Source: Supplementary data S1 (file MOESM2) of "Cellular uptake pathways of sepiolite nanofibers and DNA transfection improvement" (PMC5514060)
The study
The authors put sepiolite, a natural fibrous magnesium silicate clay, in contact with cultured mammalian cells, study how fibres and cells interact, and test the clay as a carrier for DNA. Individual fibres were earlier measured as mostly 200-400 nm long, 800 nm at most.

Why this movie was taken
It follows fibres and living cells over time by video microscopy. Single panel: a grey transmitted-light (phase-contrast-type) image showing cells, overlaid with green, taken to be the weak natural fluorescence of sepiolite; no added dye is mentioned. The cell line is not stated for the movies; probably V79 Chinese hamster cells, as in the other imaging. Sepiolite dose is not given, and no inhibitor or DNA is mentioned. The printed clock runs from 0 to about 16 h 48 min over 150 frames (about 6.8 min apart if evenly spaced). Scale bar 5 µm.

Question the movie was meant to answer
How do the positions of sepiolite fibres and cells relative to each other change, if at all, over many hours of contact?

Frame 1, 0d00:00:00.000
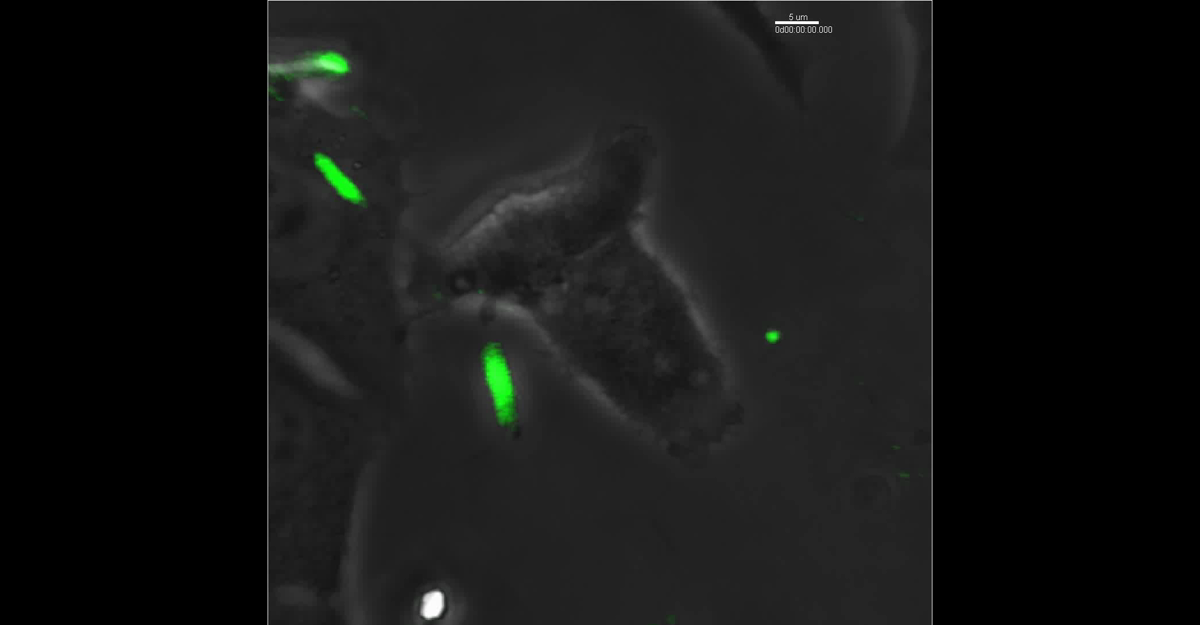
Adherent mammalian cells, probably V79 fibroblast-like cells, share a dish with sepiolite, a clay they cannot digest. Such cells spread on integrin-based adhesions, push actin-driven protrusions forward and retract their rear, so a crawling cell can run into particles lying on the substrate. Sepiolite can adsorb to cell membranes. In general, small particles can enter by endocytosis or macropinocytosis, while objects several micrometres long need phagocytosis-like engulfment or may be only partly wrapped. The movie asks whether cells and fibres meet, stay together or separate over many hours.

At the start, the central cell is attached and spread over roughly 30 µm, with an irregular margin at its far lower end that may be a protrusion. A faint line across its body could be a fold or the border between two touching cells. The fluorescent rods, up to about 9 µm long, far exceed single fibres, so they are probably bundles. One lies in the cell-free gap a few micrometres from the central cell, not yet touching it. Another overlaps the broad, flat neighbour, though a projected image cannot say whether it is inside or on top. Faint specks near a ring-like, possibly vacuolar structure at the narrow end of the central cell may be smaller clay particles; their uptake is unproven.

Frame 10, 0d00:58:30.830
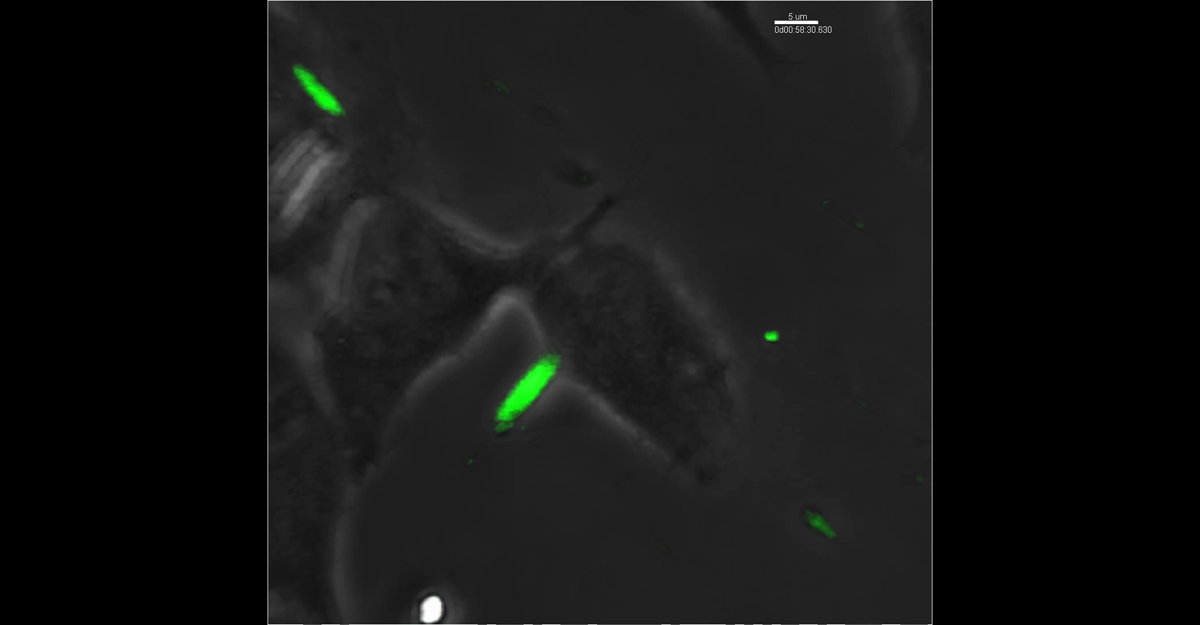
The central mass is pulling apart as two cells, so the faint line noted earlier was probably a cell border rather than a fold. The cell nearer the broad neighbour broadens and advances toward it, while its partner largely holds its ground. Their shared border opens into a deep notch, leaving a narrow connection and a thin process that is probably a retracting tail.

The bundle in the gap barely moves for about 45 min. The partner's nearby margin is already bent into a point by 0:39, and at 0:45 a small dark fold stands out from that point toward the bundle. The bundle then swings by about 45 degrees within 13 min until one end meets the same point. This order suggests that a small actin-driven protrusion caught the clay and turned it, though a push from the reshaping cells remains possible. Contact is not uptake: most of the bundle lies outside.

The bundle over the neighbour turns and travels roughly 10 µm, while the isolated particle stays put, excluding stage drift. The cell probably carries it, on its surface or inside. The specks near the vacuole-like ring do not persist, weakening the case for uptake there.

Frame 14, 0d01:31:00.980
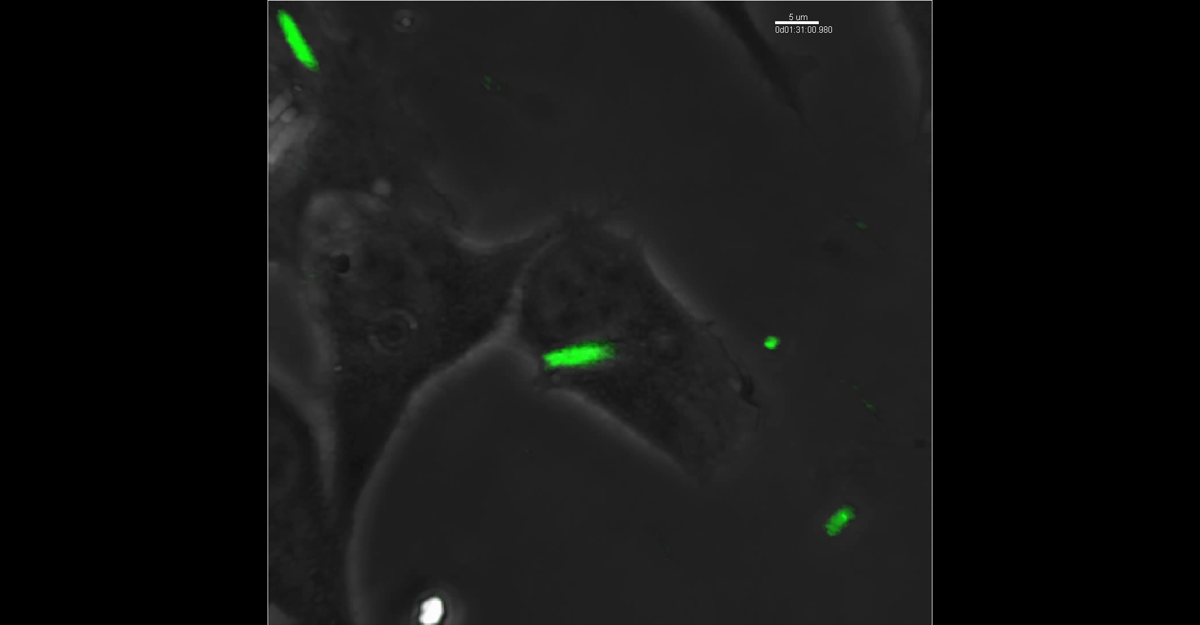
The partner cell draws the contacting bundle over its body. Most of the roughly 7 µm shift happens within about 13 min, faster than any local advance of the cell edge; the bundle then mainly rotates, with its outer end staying near the margin. The isolated particle stays in place, so this is active transport. A likely mechanism is membrane adhesion coupled to rearward actin flow, which in other crawling cells carries surface particles inward at similar speeds. The bundle also dims and appears shorter before partly brightening, suggesting tilt or a height change. It could be riding on the upper surface, lying beneath the cell or becoming engulfed; this view cannot tell.

The two cells are not completing their separation, as I suggested earlier: the notch becomes shallower and their shared border lengthens, while the thin process withdraws. The broad neighbour's bundle travels another 6 µm or so and turns, consistent with continued carriage by that cell.

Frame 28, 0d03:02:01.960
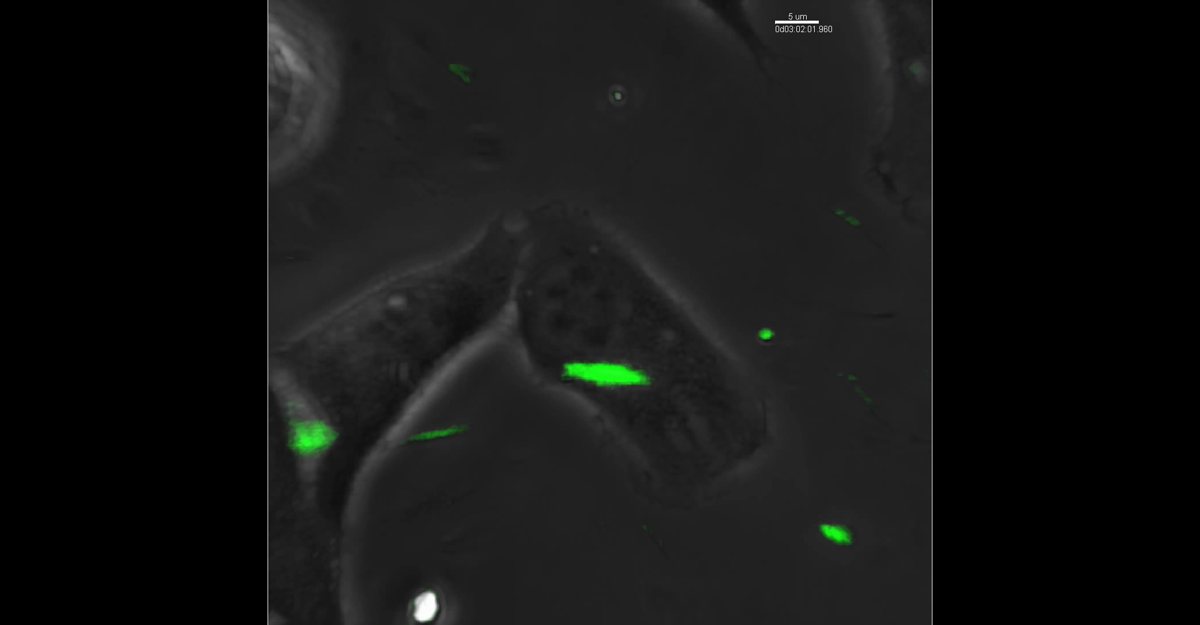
The partner cell retains its bundle and moves it about 5 µm farther from the margin, relative to the isolated particle, to beside what is probably the nucleus (a smooth oval with dark, nucleolus-like spots). The bundle turns roughly 15 degrees, now slower than during the initial draw inward. Continued membrane coupling to actin flow could explain this, as could transport inside the cell if engulfment has occurred; its recovery after brief dimming fits a change in height, not proof of uptake.

A free bundle also turns without touching a cell, so rotation alone does not show active handling.

The adjoining cell keeps its border with the partner but withdraws its upper edge several micrometres, mostly within the single step from 2:36 to 2:42. In that same step the broad neighbour pulls its sheet in to a compact, refractile body, which is round by 3:02, and its bundle disappears from view. Such abrupt, joint retraction fits contractile rounding, perhaps on entry into mitosis. New sepiolite also appears at the adjoining cell's margins, either settling from the medium or carried in.

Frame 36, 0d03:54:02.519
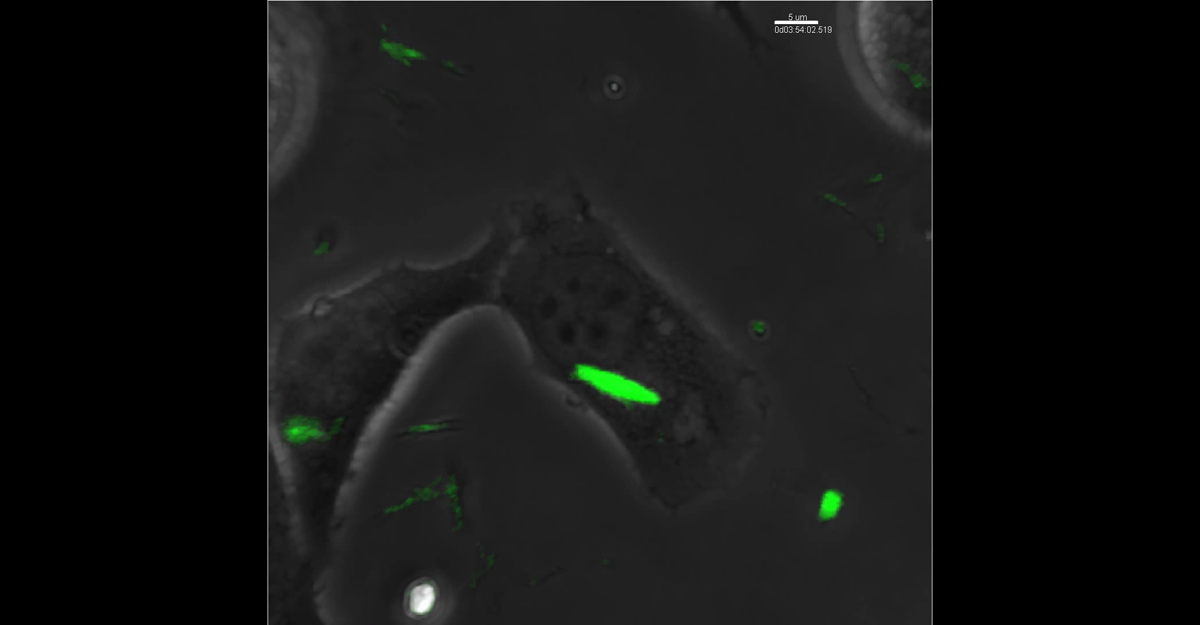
The partner cell now holds its bundle beside the nucleus rather than drawing it steadily onward. The bundle moves about 4.5 µm by 3:34, most of it within about 13 min near 3:15, then drifts back about 2 µm; the nucleus later moves the same way as the first shift, and the bundle tilts only about 15 degrees. The compact bundle lying free beyond the cell swings through much larger angles, so the cell-associated one is mechanically restrained. Membrane adhesion or cytoskeletal confinement after engulfment would both do this. The cell's far end forms shifting dark folds, probably actin-driven ruffles, with little net advance. Ruffles can feed macropinocytosis, but one several micrometres deep in the cell is not seen taking in clay.

The adjoining cell's left border shifts outward by 3-4 µm past a sepiolite clump that itself hardly moves, so here contact arises by spreading over or under the clay, not by transport.

At the opposite side of the field, a second neighbour thickens and rounds within about 20 min, through contraction or mitotic entry.

The isolated particle stays in place but loses about two thirds of its fluorescence after 3:21 while its outline remains visible. Bleaching or a small focus change could do this, so missing fluorescence does not prove missing clay.

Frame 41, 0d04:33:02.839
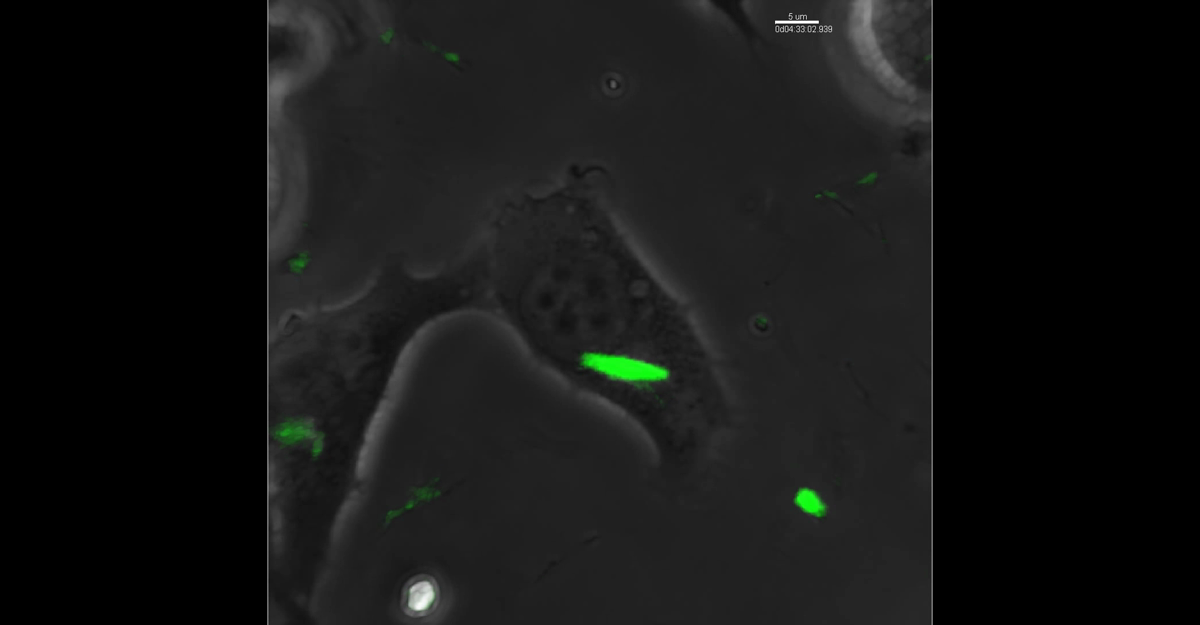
The partner cell retracts the end beyond its bundle by about 4-5 µm while its opposite end, past the nucleus, throws up ruffles and edges forward. It probably shifts Rac-driven protrusion to one end and lets actomyosin contraction dominate at the other. Small pale vesicles lie just behind those ruffles from 4:07, an early hint of macropinocytosis. Its nucleus moves roughly 1 µm that way and the bundle about 2 µm, staying alongside it, so the clay now travels with the cell body. The bundle levels by about 10-15 degrees, mostly within 7 min near 4:04, then hardly turns, while the free bundle keeps tumbling. A faint clay wisp beside the bundle follows it. This strengthens stable attachment or confinement, but still does not prove uptake.

The broad neighbour that rounded first develops a cleft from about 4:20 and shows two rounded lobes by 4:33. Coming about 1.5 h after it rounded, this favours mitosis and cytokinesis over simple contraction, although much of the cell lies out of view. The second neighbour, on the opposite side, stays smoothly round, and the fluorescence over it largely leaves the field or focus.

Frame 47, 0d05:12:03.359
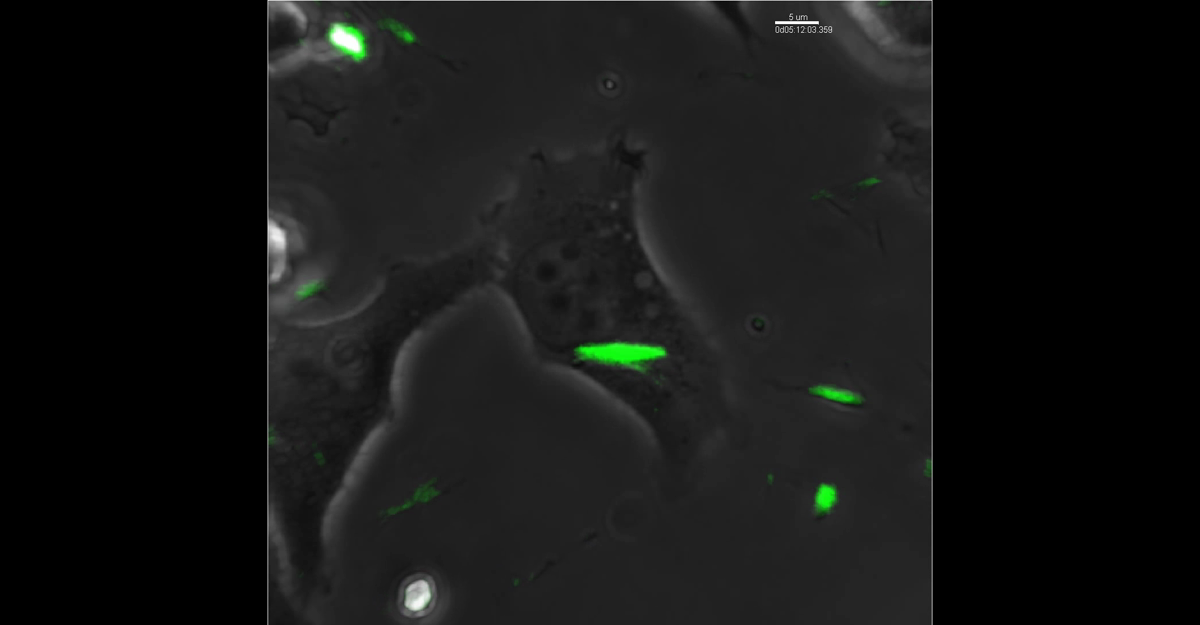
The partner cell keeps crawling toward its ruffling end, which gains roughly 2-3 µm, while its rear narrows and draws in slightly. The nucleus and bundle each shift about 2 µm that way, and the bundle levels by another 10 degrees or so. The clay therefore still moves as if coupled to the cell body, inside or outside it.

At 4:52 the front ruffle curls into a loop, and by 4:59 larger pale round vesicles join the small ones just behind it, then look smaller or dispersed. This sequence fits macropinocytosis, although closure is not resolved and the vesicles carry no detectable clay fluorescence. Brief ruffles along the lower flank bring no lasting advance.

The first rounded neighbour's two lobes move apart, and by 5:12 thin, folded margins extend around them, supporting division followed by daughter respreading. A bright, refractile clay mass appears beside the upper lobe at 4:52 and stays near it, so a daughter may carry it. A small clump shifts about 2-3 µm as the lower lobe's margin reaches it, probably displaced by the cell. The second neighbour remains round.

A new bundle appears abruptly on cell-free substrate, so delivery from the medium continues without cell transport.

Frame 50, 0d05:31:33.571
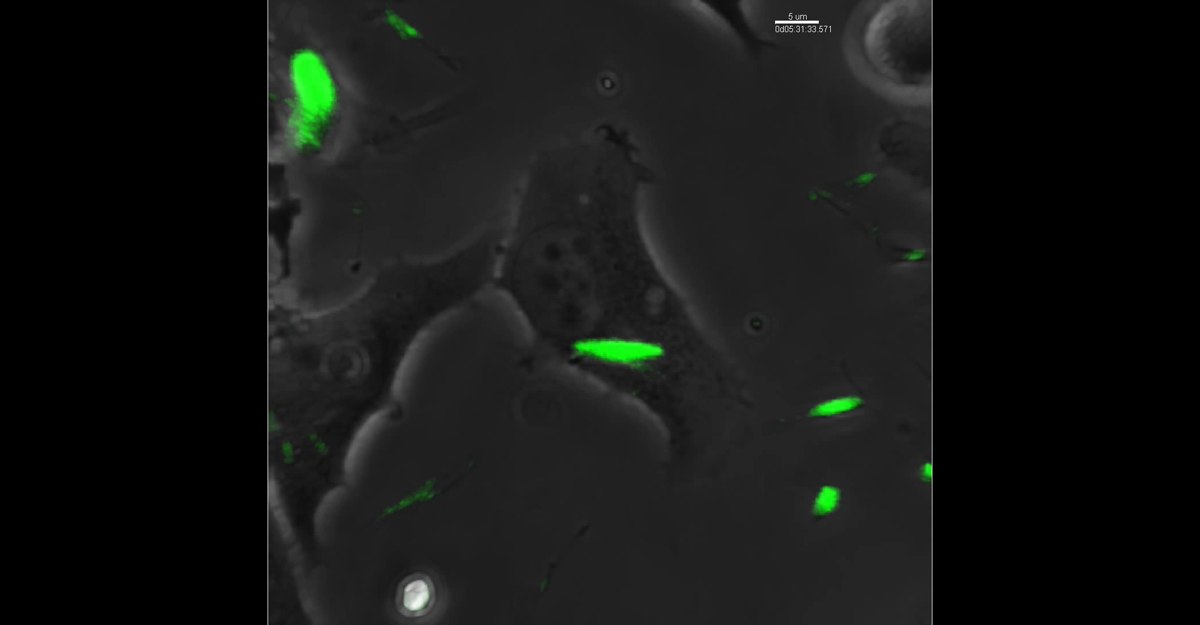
The partner cell's nucleus moves about 1.5 µm toward the ruffling front and rotates by roughly 25-30 degrees, judging from its nucleoli, while the bundle stays nearly fixed against the isolated particle and tilts only about 5 degrees. The clay is therefore not tied to the nucleus, which weakens my earlier suggestion that it simply travels with the cell body. Adhesion to the substrate or cortex could hold it; so could cytoskeletal confinement. In other migrating cells, motor and actin forces turn the nucleus. The front gains perhaps 1-2 µm through ruffles that fold and unfold within one or two frames.

The adjoining cell's free margin withdraws about 1 µm between fixed points, forming scallops, as expected when contraction pulls against persisting adhesions.

The first divided neighbour's daughters lose refractility and put out folded edges, so they are probably respreading. The clay mass beside the upper one moves about 7 µm and lengthens to about 10 µm, probably tilting flat or coming into focus as its cell moves. A smaller clump shifts about 3 µm, then disappears from view; uptake is not shown.

The second rounded neighbour's outline becomes notched at 5:18, and a smaller round lobe bulges in by 5:25. This suggests that it too divides, nearly 2 h after rounding, although most of it lies out of view.

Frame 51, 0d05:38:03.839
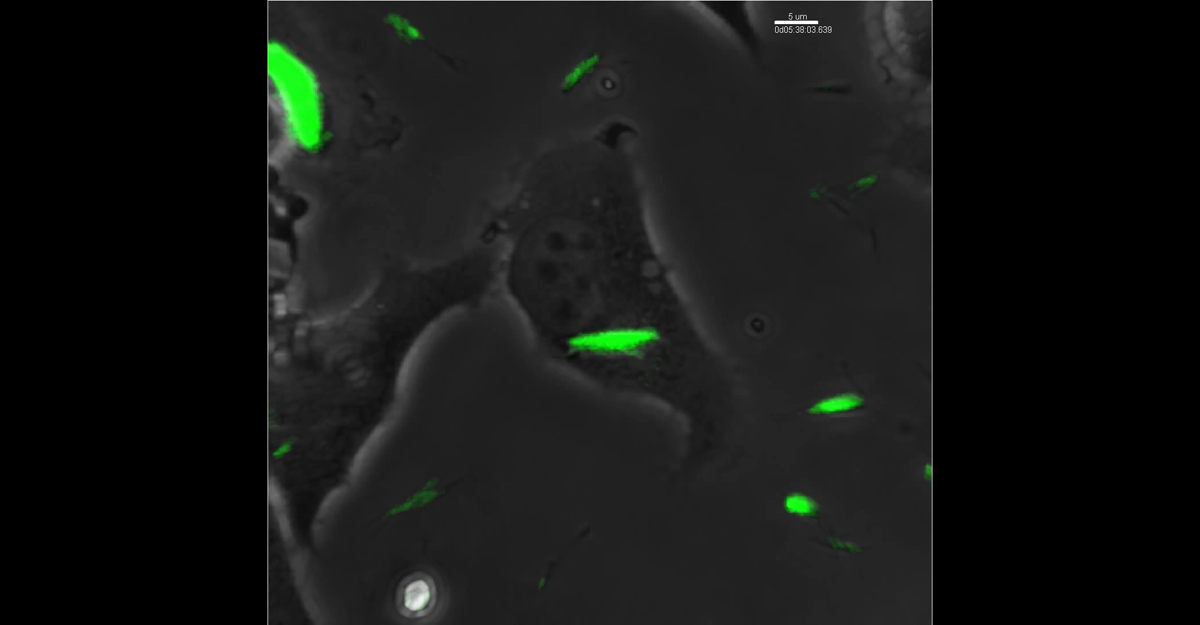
The partner cell is again carrying its bundle forward. Against the unmoved isolated particle, the clay shifts about 1.2 µm and tilts roughly 10 degrees, the nucleus moves just under 1 µm the same way, and the rear narrows by about 2 µm. Rear contraction could push the cell contents forward, so the bundle's stillness last time was a pause, not firm anchorage. A pale vesicle nearby moves about 3 µm, probably by motor transport or flow that the large bundle does not follow. Whether the clay is inside remains open.

The adjoining cell fills in its scalloped margin by up to 2 µm, probably by relaxation or renewed protrusion, and a small ruffle forms where it meets the partner.

The second rounded neighbour loses its smooth, refractile outline and extends folded edges, consistent with respreading. By the large clay mass, dark ruffles appear as its far end swings about 4 µm.

A roughly 5 µm bundle appears on bare substrate ahead of the partner's front, not yet touching it; a free compact bundle drifts about 3 µm unaided.

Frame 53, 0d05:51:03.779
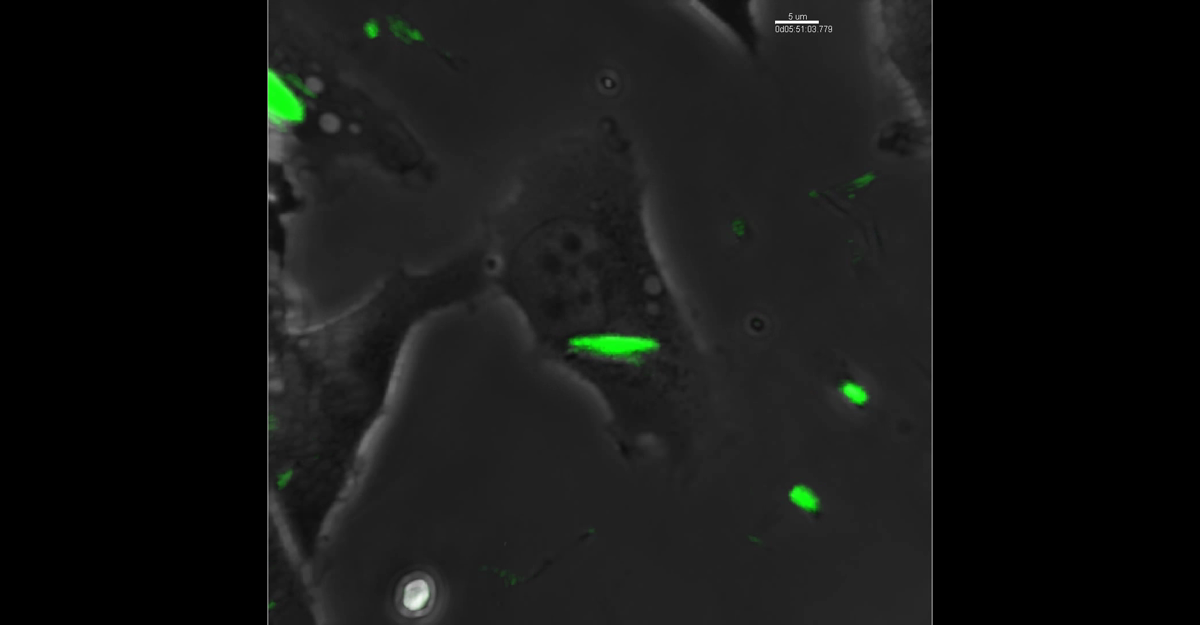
The partner cell stops behaving like a cell with one settled front. Its leading ruffle shrinks without net advance, while the narrow rear beyond the bundle throws out a thin, folded margin about 5 µm onto bare substrate, mostly by 5:44. Rac-driven actin assembly has probably reactivated there as rear contraction eased. The nucleus turns another 25-30 degrees, but the bundle shifts only about 0.5 µm and tilts only about 5 degrees, so the clay remains held independently of nuclear rotation.

The cell carrying the large clay mass extends ruffles, with a faint clay strip among them at 5:44. By 5:51 it has a pointed protrusion reaching about 4 µm farther and pale vesicles up to about 2.5 µm wide beside the mass. A similar clay strip then lies beside the mass and vesicles, about 10 µm deeper. The ruffles may have drawn it inward, but it cannot be followed between frames. Macropinocytosis fits, yet the vesicles themselves show no clay signal.

The second rounded neighbour keeps respreading. The bundle ahead of the partner vanishes without visible contact, probably by drifting out of focus rather than by uptake.

